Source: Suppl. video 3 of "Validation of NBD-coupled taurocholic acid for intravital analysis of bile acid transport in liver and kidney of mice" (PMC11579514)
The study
The authors attach a small green fluorophore (NBD) to the bile acid taurocholic acid, giving 3β-NBD-TCA, and test whether it can be used to follow bile acid transport in cultured cells and, by two-photon microscopy, in the liver and kidney of living, anaesthetised mice.

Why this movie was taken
It shows the liver of a male mouse lacking the mOatp1a/1b cluster of uptake transporters, without the Ntcp inhibitor Myrcludex B; a companion movie shows the same genotype with the inhibitor. Green is 3β-NBD-TCA, red is TMRE (a mitochondrial membrane potential marker), blue is Hoechst 33258 (nuclei). TMRE and Hoechst were injected about 15 min before recording; 3β-NBD-TCA (50 µg) was injected into the tail vein a few seconds after recording began. The compartments the authors analyse are sinusoids (blood), hepatocytes and bile canaliculi. Single panel; printed clock 0.0 to 120.0 min; scale bar 50 µm.

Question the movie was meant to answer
Without the mOatp1a/1b transporters, where in the liver does the green signal appear, when, and how does it change over time?

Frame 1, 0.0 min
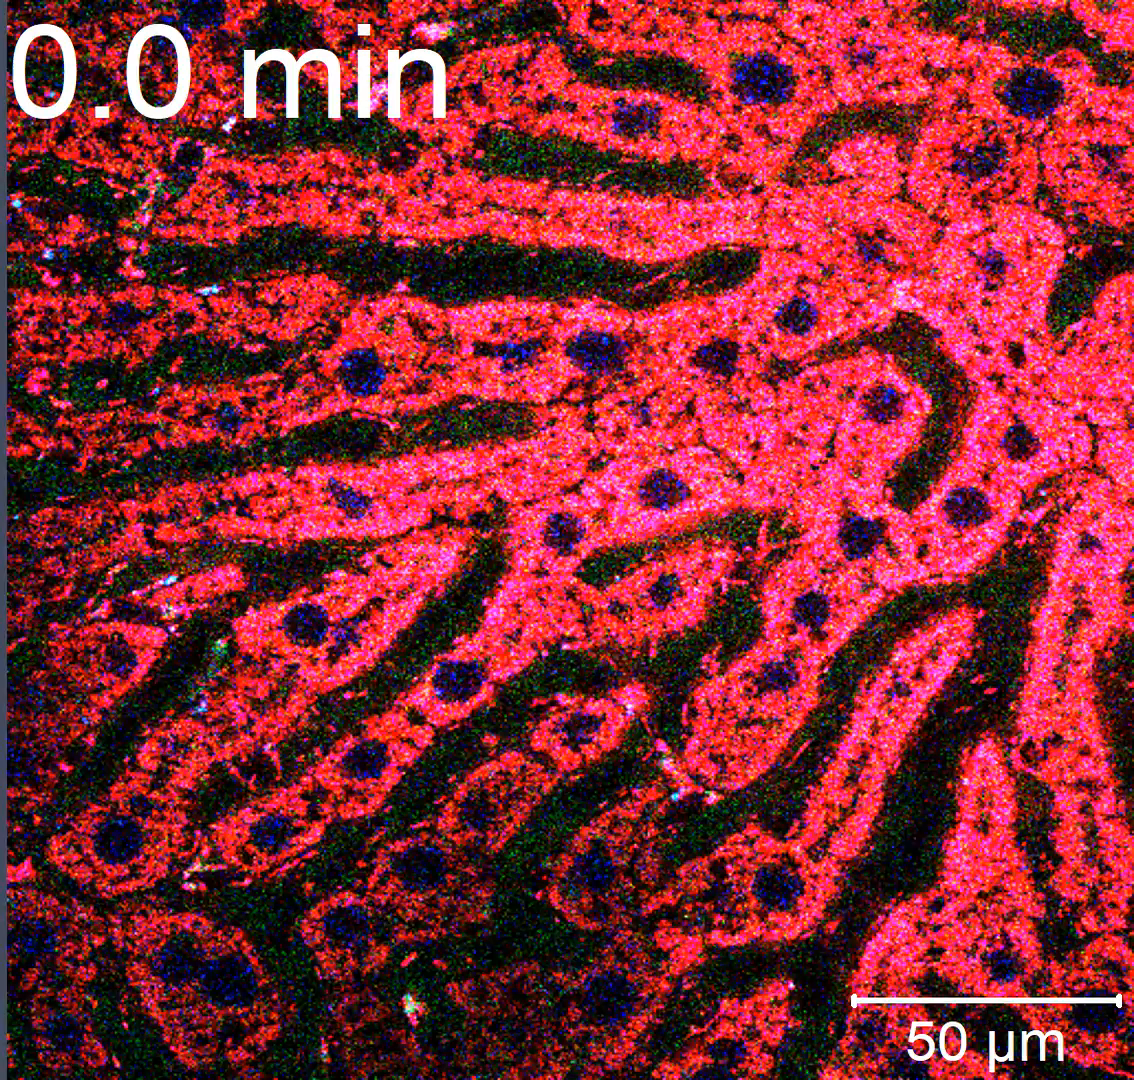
The hepatocytes are energised and the labelled bile acid has not visibly arrived, so this frame is the baseline. Hepatocytes form branching plates between sinusoids, the capillaries that bathe their basolateral faces in blood. TMRE accumulates in their polarised mitochondria and fills the cytoplasm, leaving the round, Hoechst-labelled nuclei as gaps; at least one cell appears binucleate, which is common in liver. The sinusoids are the long, TMRE-poor channels, with only faint, grainy signal in the NBD channel, probably background.

Normally, hepatocytes take conjugated bile acids from blood through Ntcp and, in part, Oatp transporters, then export them, mainly through Bsep, across the apical membrane into bile canaliculi. These narrow channels between neighbouring hepatocytes carry bile towards the portal bile ducts, against the direction of blood flow. Some thin TMRE-free lines between cells may be canaliculi, but without bile acid signal they cannot be identified securely.

This mouse lacks Oatp1a/1b but Ntcp is not inhibited, so the injection tests whether the remaining uptake routes can move 3β-NBD-TCA from blood through hepatocytes into bile. TMRE is weaker in some plates, towards the lower left; that may reflect lobular zonation, since periportal hepatocytes often retain more TMRE, or uneven imaging depth.

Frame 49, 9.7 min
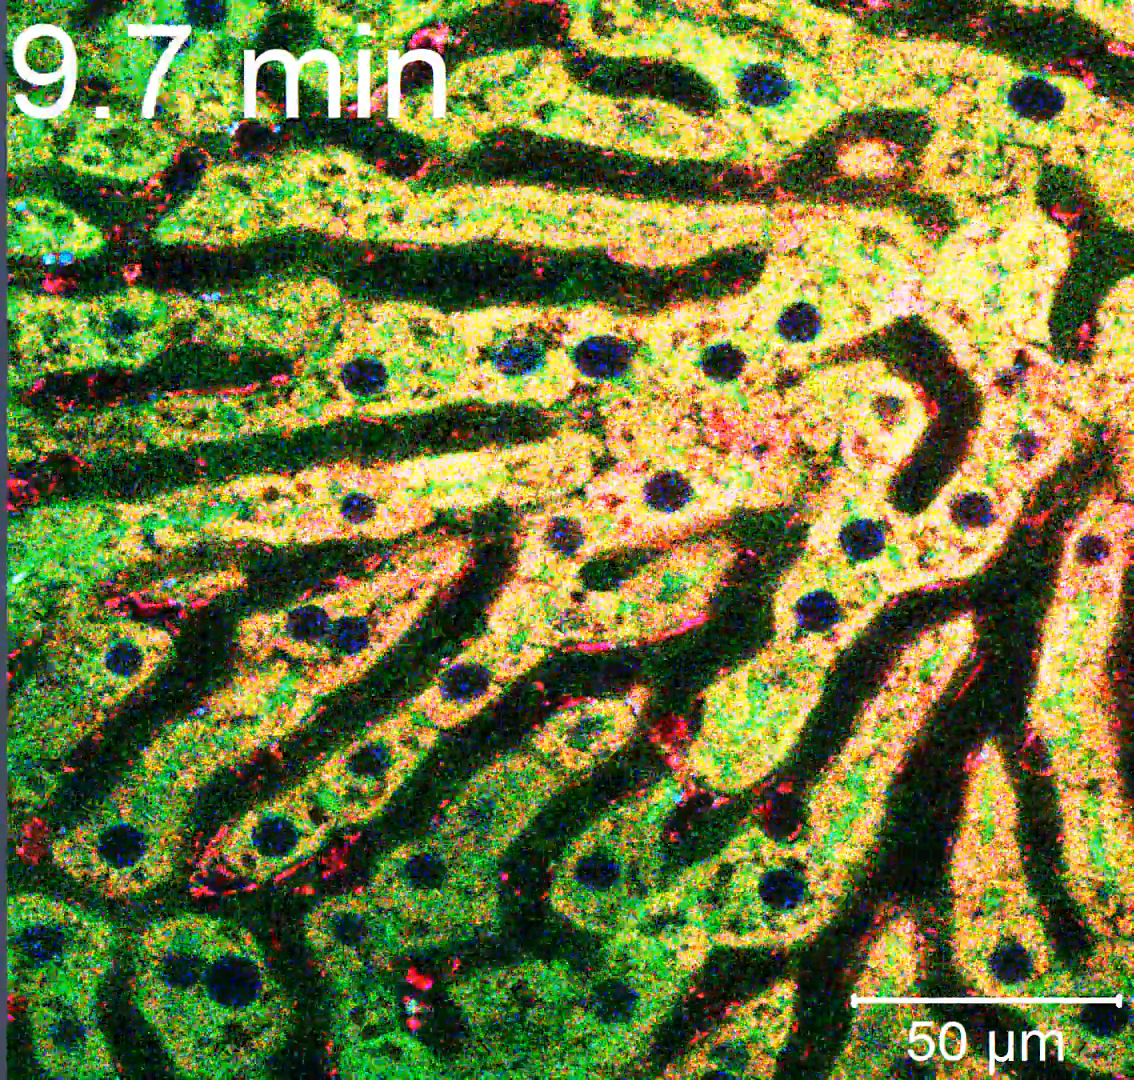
Hepatocytes have taken much of the labelled bile acid out of the blood, so loss of Oatp1a/1b does not block uptake. 3β-NBD-TCA enters the sinusoids at about 0.4 min, with dark streaks where flowing blood cells probably exclude it. It lights the sinusoid stretches among the TMRE-rich plates first and those among the TMRE-poor plates about two seconds later. The TMRE-rich plates therefore lie upstream, nearer the portal supply, which fits the stronger periportal TMRE known from other mouse livers (PMC10902380).

Hepatocyte cytoplasm begins to brighten within seconds of arrival, in all plates at once, and by about 2 min outshines the neighbouring blood. Blood falls halfway back to baseline by about 5 min, as expected when uptake depletes plasma. Ntcp is the likely main route, since the mouse carrier transports this probe in cultured cells (PMC12169615), but this movie alone cannot prove it.

The label spreads through the cytoplasm but largely spares nuclei. TMRE-bright patches along sinusoid walls show little NBD; these are probably endothelial or Kupffer cells, suggesting that uptake is selective for hepatocytes.

Cytoplasmic NBD levels off at 7 to 8 min, so uptake and removal are now roughly balanced. Canaliculi do not yet stand out, although they could hold label as bright as the cytoplasm around them. The TMRE-poor plates look NBD-dominated only because their TMRE is weak; their NBD is lower than upstream.

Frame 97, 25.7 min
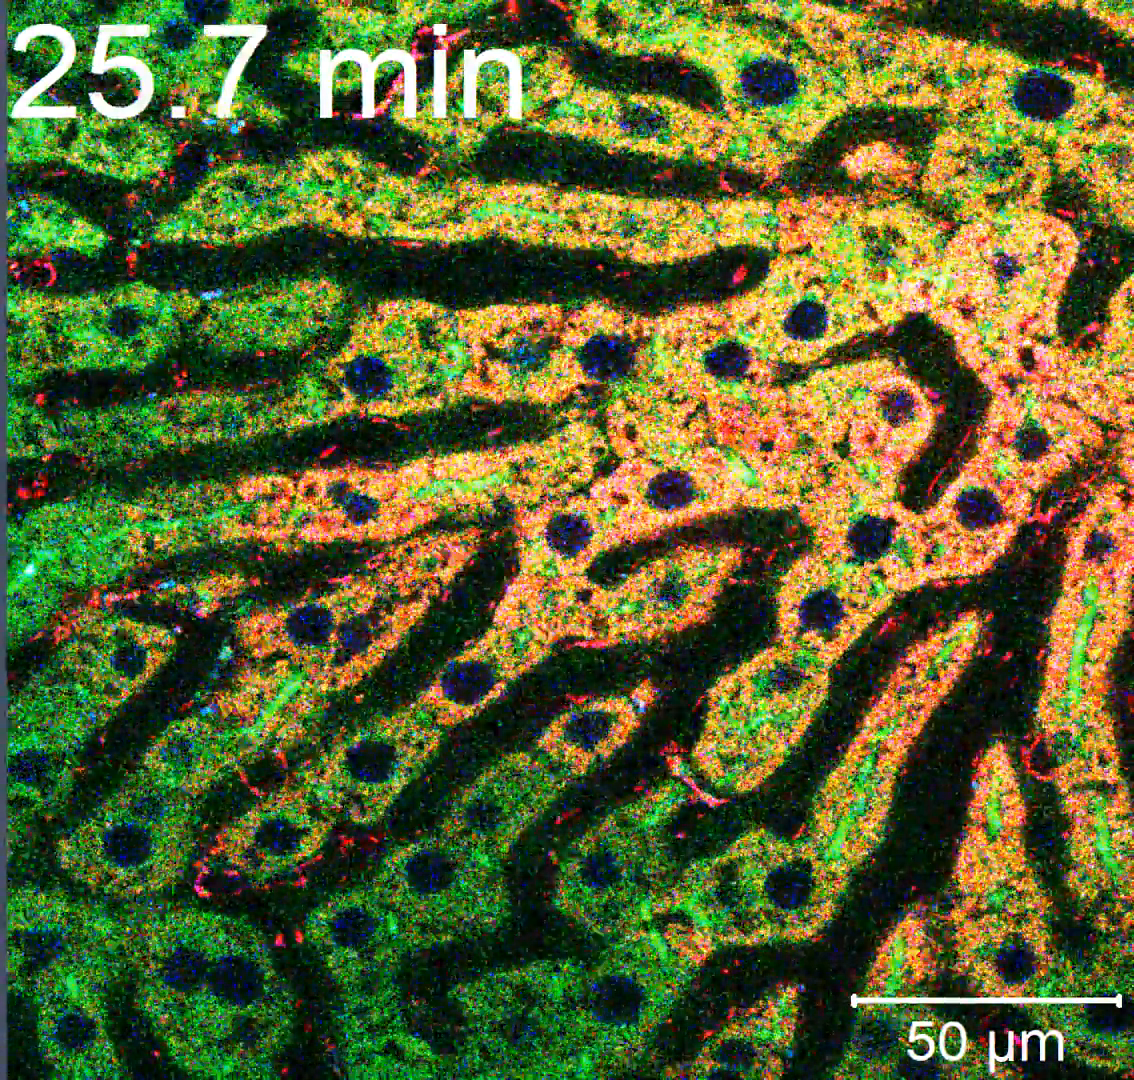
Hepatocytes are now exporting the labelled bile acid into bile, and removal from the cytoplasm has overtaken uptake. Fine NBD-bright lines emerge gradually along the midlines of several plates, with hints by 12 to 15 min, and are distinct by about 20 min, most clearly in the narrow plates beside the forked sinusoid. Their position between opposing hepatocytes, away from the sinusoids, identifies them as bile canaliculi. Along one of these channels, the line was no brighter than the cytoplasm at 9 min but is about 30% brighter by 25.7 min.

That contrast grows because the flanking cytoplasm loses about a quarter of its signal while the line holds nearly steady. Export probably keeps the channel supplied while the cells drain, and the channel may have begun filling earlier, hidden by bright cytoplasm. Some of the earlier bright patches could have been such canaliculi. The sinusoids become darker still, so little label remains in blood to replace what leaves.

Canaliculi outshining the cytoplasm suggests concentrative, ATP-driven export, probably through Bsep, although the movie cannot identify the transporter. Bleaching may add to the cytoplasmic fall but would not by itself create selective canalicular signal. Loss of Oatp1a/1b thus leaves the blood-to-bile route working. TMRE persists in most plates, so their mitochondria remain polarised.

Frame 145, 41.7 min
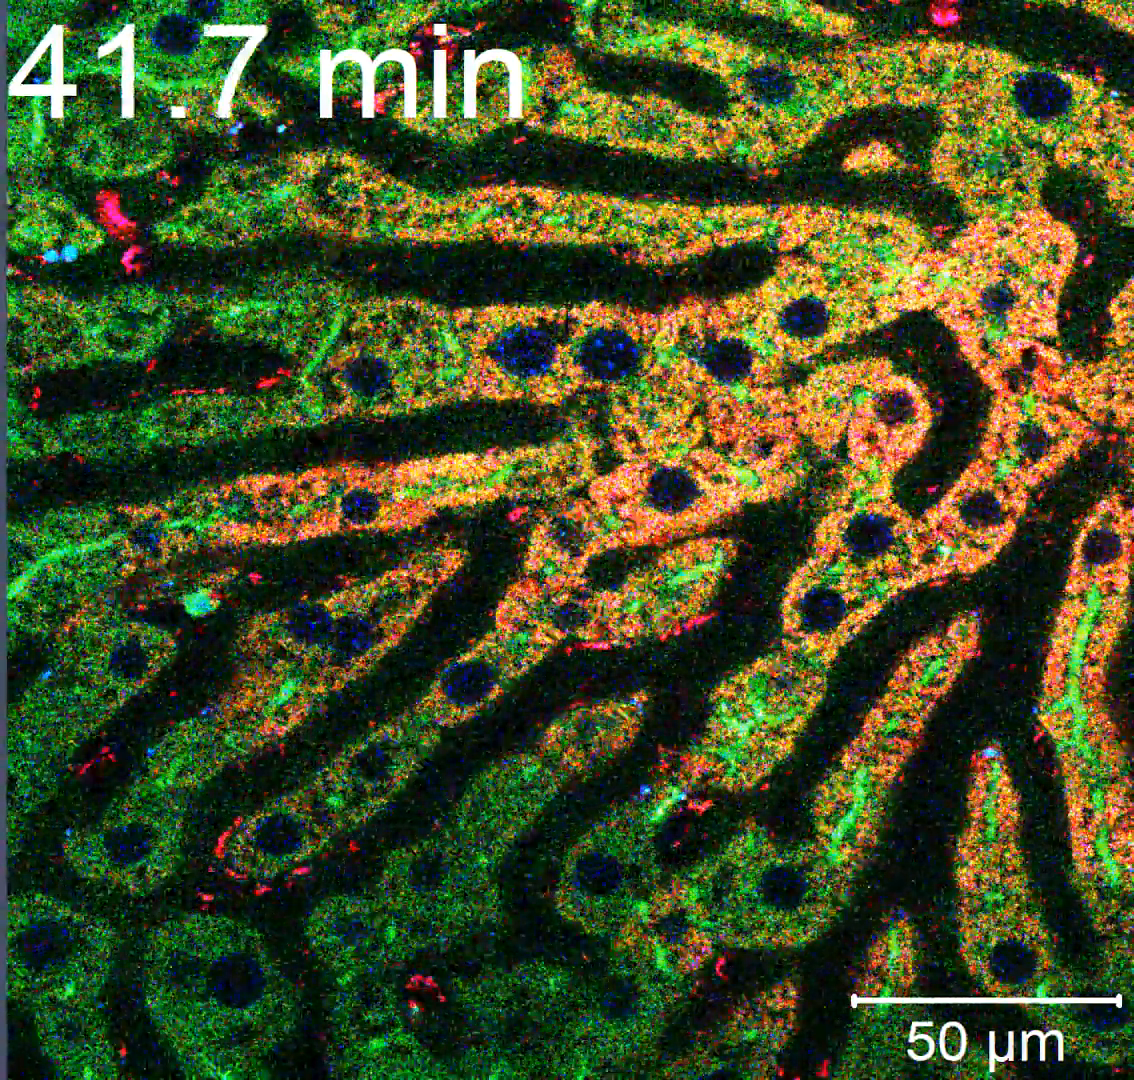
The hepatocytes keep clearing labelled bile acid into bile, now in a slow emptying phase rather than a new stage. Cytoplasmic NBD signal falls by about a quarter in the downstream, TMRE-poor plates and by about 15% in the upstream, TMRE-rich ones. Canaliculi stay bright along the plate midlines, so the contrast between bile and cell increases, reaching about 1.4-fold in one narrow plate by 40 min. Because canalicular bile normally drains towards the ducts, persistent signal probably means that continuing export replaces much of what leaves; slow drainage could look similar. Sinusoids stay dark, with no visible return of label to blood.

Canalicular segments now also stand out in the TMRE-poor plates, so export is not confined to one zone. Some of these, like the nuclei that come and go, reflect small shifts in the imaging plane, so they do not prove that the network is spreading.

TMRE falls more than NBD downstream, by about 40%, against about 15% upstream, where the initial signal was saturated. Dye loss or bleaching is as plausible as partial depolarisation, and the TMRE-rich hepatocytes still look energised.

A compact body bright in both the Hoechst and NBD channels, but not in TMRE, comes into view beside a downstream sinusoid by about 30 min and stays there. It may be a dying or autofluorescent cell; the movie cannot tell.

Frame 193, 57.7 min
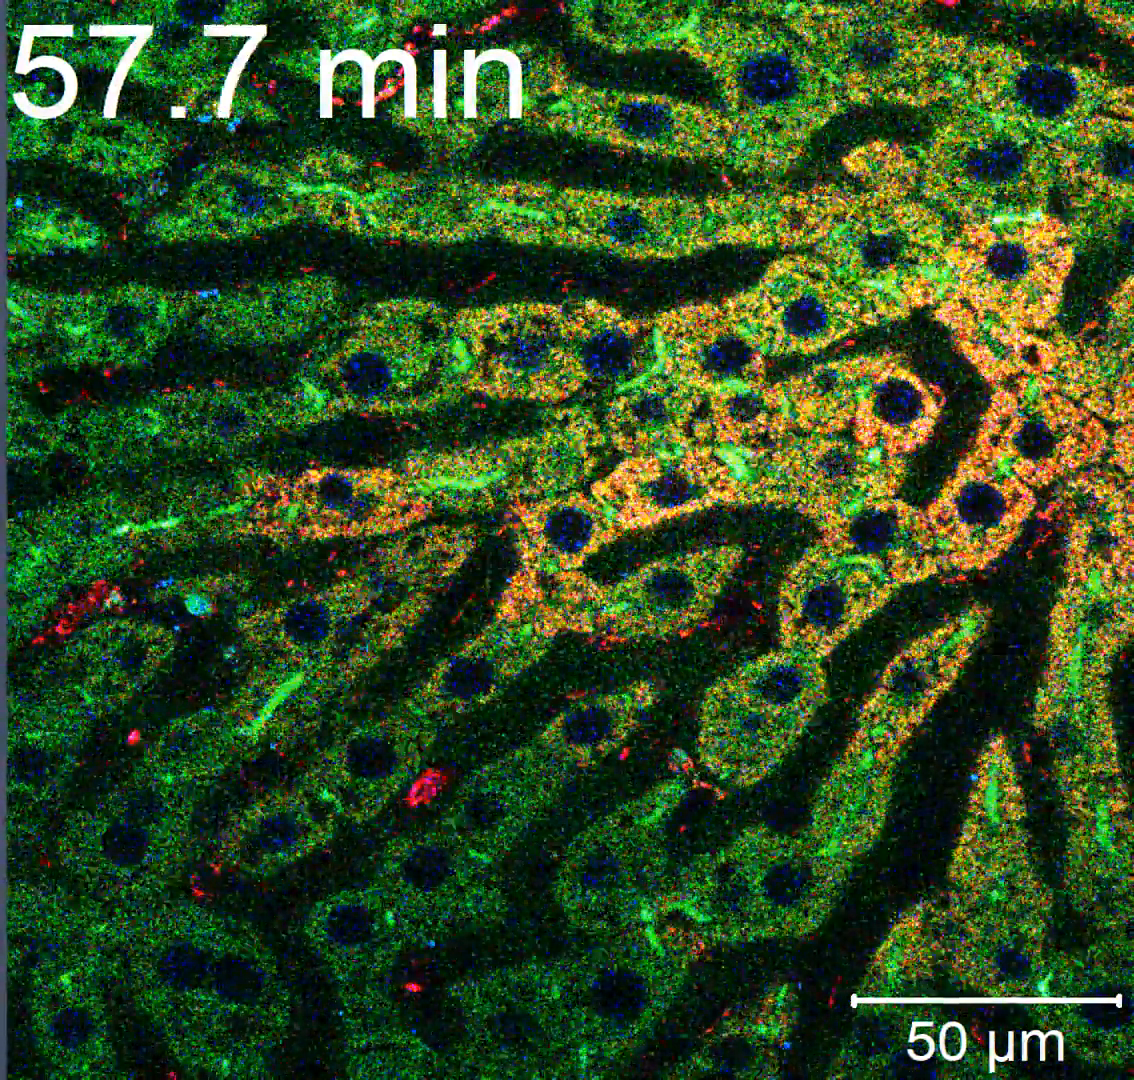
The hepatocytes are still moving bile acid into bile, but cytoplasmic clearance has become very slow. 3β-NBD-TCA in the TMRE-rich cytoplasm hardly changes over these 16 minutes and falls only slightly in the TMRE-poor plates, while the sinusoids stay dark and short canalicular segments stay bright between cells. The remaining label may be bound inside cells, or small amounts returning in blood may replace what is exported; the movie cannot separate these.

More canalicular segments now show within the TMRE-rich plates, where a few were already visible by about 26 min. Nuclei emerge in the same area, so a shift in imaging plane probably reveals some of these segments.

TMRE declines further and unevenly, lasting longest in the upstream plates around the curved sinusoid. This may reflect zonal differences in dye retention or mitochondrial potential, but the plane shift and bleaching also contribute.

A TMRE-bright body appears in a central sinusoid at about 43 min, lingers at its wall while changing shape, then moves along the vessel from about 51 min and is gone by 53.4 min. Some such bodies are therefore probably mobile blood or immune cells rather than fixed wall cells.

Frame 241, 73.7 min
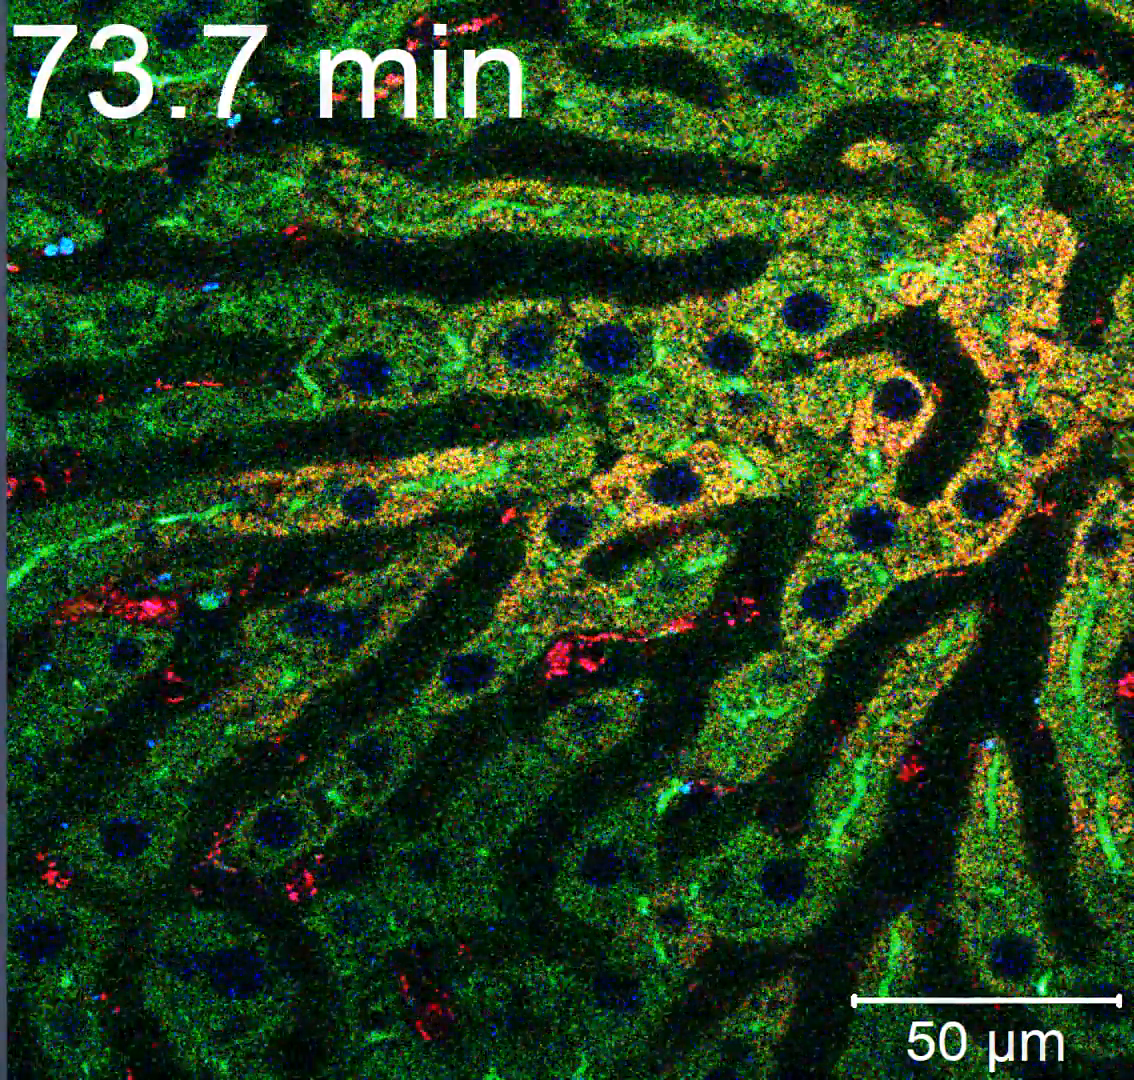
The hepatocytes remain in the slow clearance phase: canaliculi still outshine the cytoplasm and the sinusoids stay dark. Labelled bile acid therefore shows no visible leak back to blood, an hour after most of it was taken up. Clearance is zonal. Above their pre-injection signal, the upstream TMRE-rich hepatocytes still hold about half of their peak label, whereas downstream, TMRE-poor plates hold only about a fifth to a third. Downstream cells may export faster or bind less, and differences in bleaching could add; TMRE bleed-through cannot explain it, because TMRE has fallen as well.

Canaliculi run as long, nearly continuous lines along the midlines of the narrow plates beside the forked sinusoid. They dimmed around 57 min and recovered by about 60 min, together with a change in which nuclei are in view, and are no more contrasted than at 40 min. A plane shift, rather than a new burst of export, explains this. In these plates TMRE is stronger toward the sinusoidal sides, which fits apical bile channels flanked by mitochondria-filled cytoplasm.

TMRE continues its slow, uneven decline. Several TMRE-bright bodies, some ring-like around a dark centre, cluster in a central sinusoid from about 60 min and keep changing shape. Around 70 min some move away down a branch, while others stay or settle farther along the wall by 73.7 min. These are probably crawling immune cells, though the movie cannot identify their types.

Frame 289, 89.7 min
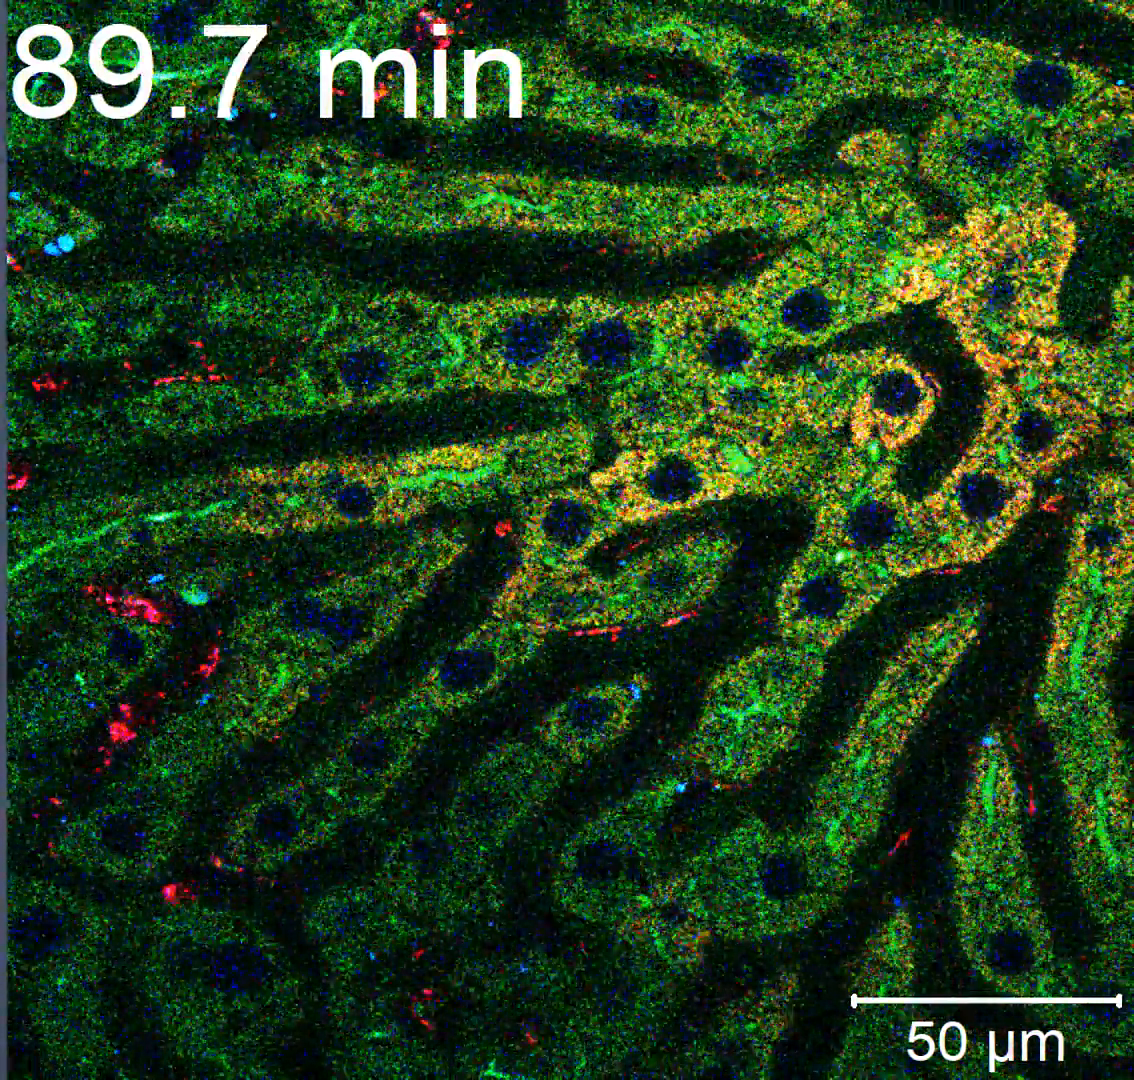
The hepatocytes stay in slow clearance. Cytoplasmic 3β-NBD-TCA falls only slightly, and the sinusoids remain dark, so label still does not visibly return to blood. Canaliculi remain brighter than cytoplasm. Those in the narrow plates beside the forked sinusoid look thinner and more broken at 89.7 min, but where one can be followed it keeps about a 1.3-fold contrast over its flanks, fading in step with the cytoplasm. The canaliculus in the TMRE-rich central plate also persists, so the network is not emptying ahead of the cells. Nuclei shift in and out of view, and at 87.4 min a canaliculus beside the curved sinusoid is exposed only briefly, so small changes of plane explain much of the altered appearance.

TMRE still marks the plates around the curved sinusoid most strongly. Within the sinusoids, thin TMRE-bright strips stay along the walls, consistent with resident endothelial or Kupffer cells. Other bodies regroup and change shape within minutes, especially in the downstream sinusoids. A narrow one, roughly 25 µm long, lies along a sinusoid at 84.4 min but is absent both 20 s before and 20 s after; it is probably a passing immune cell stretched by the capillary. Both fixed and mobile cells therefore contribute to this signal.

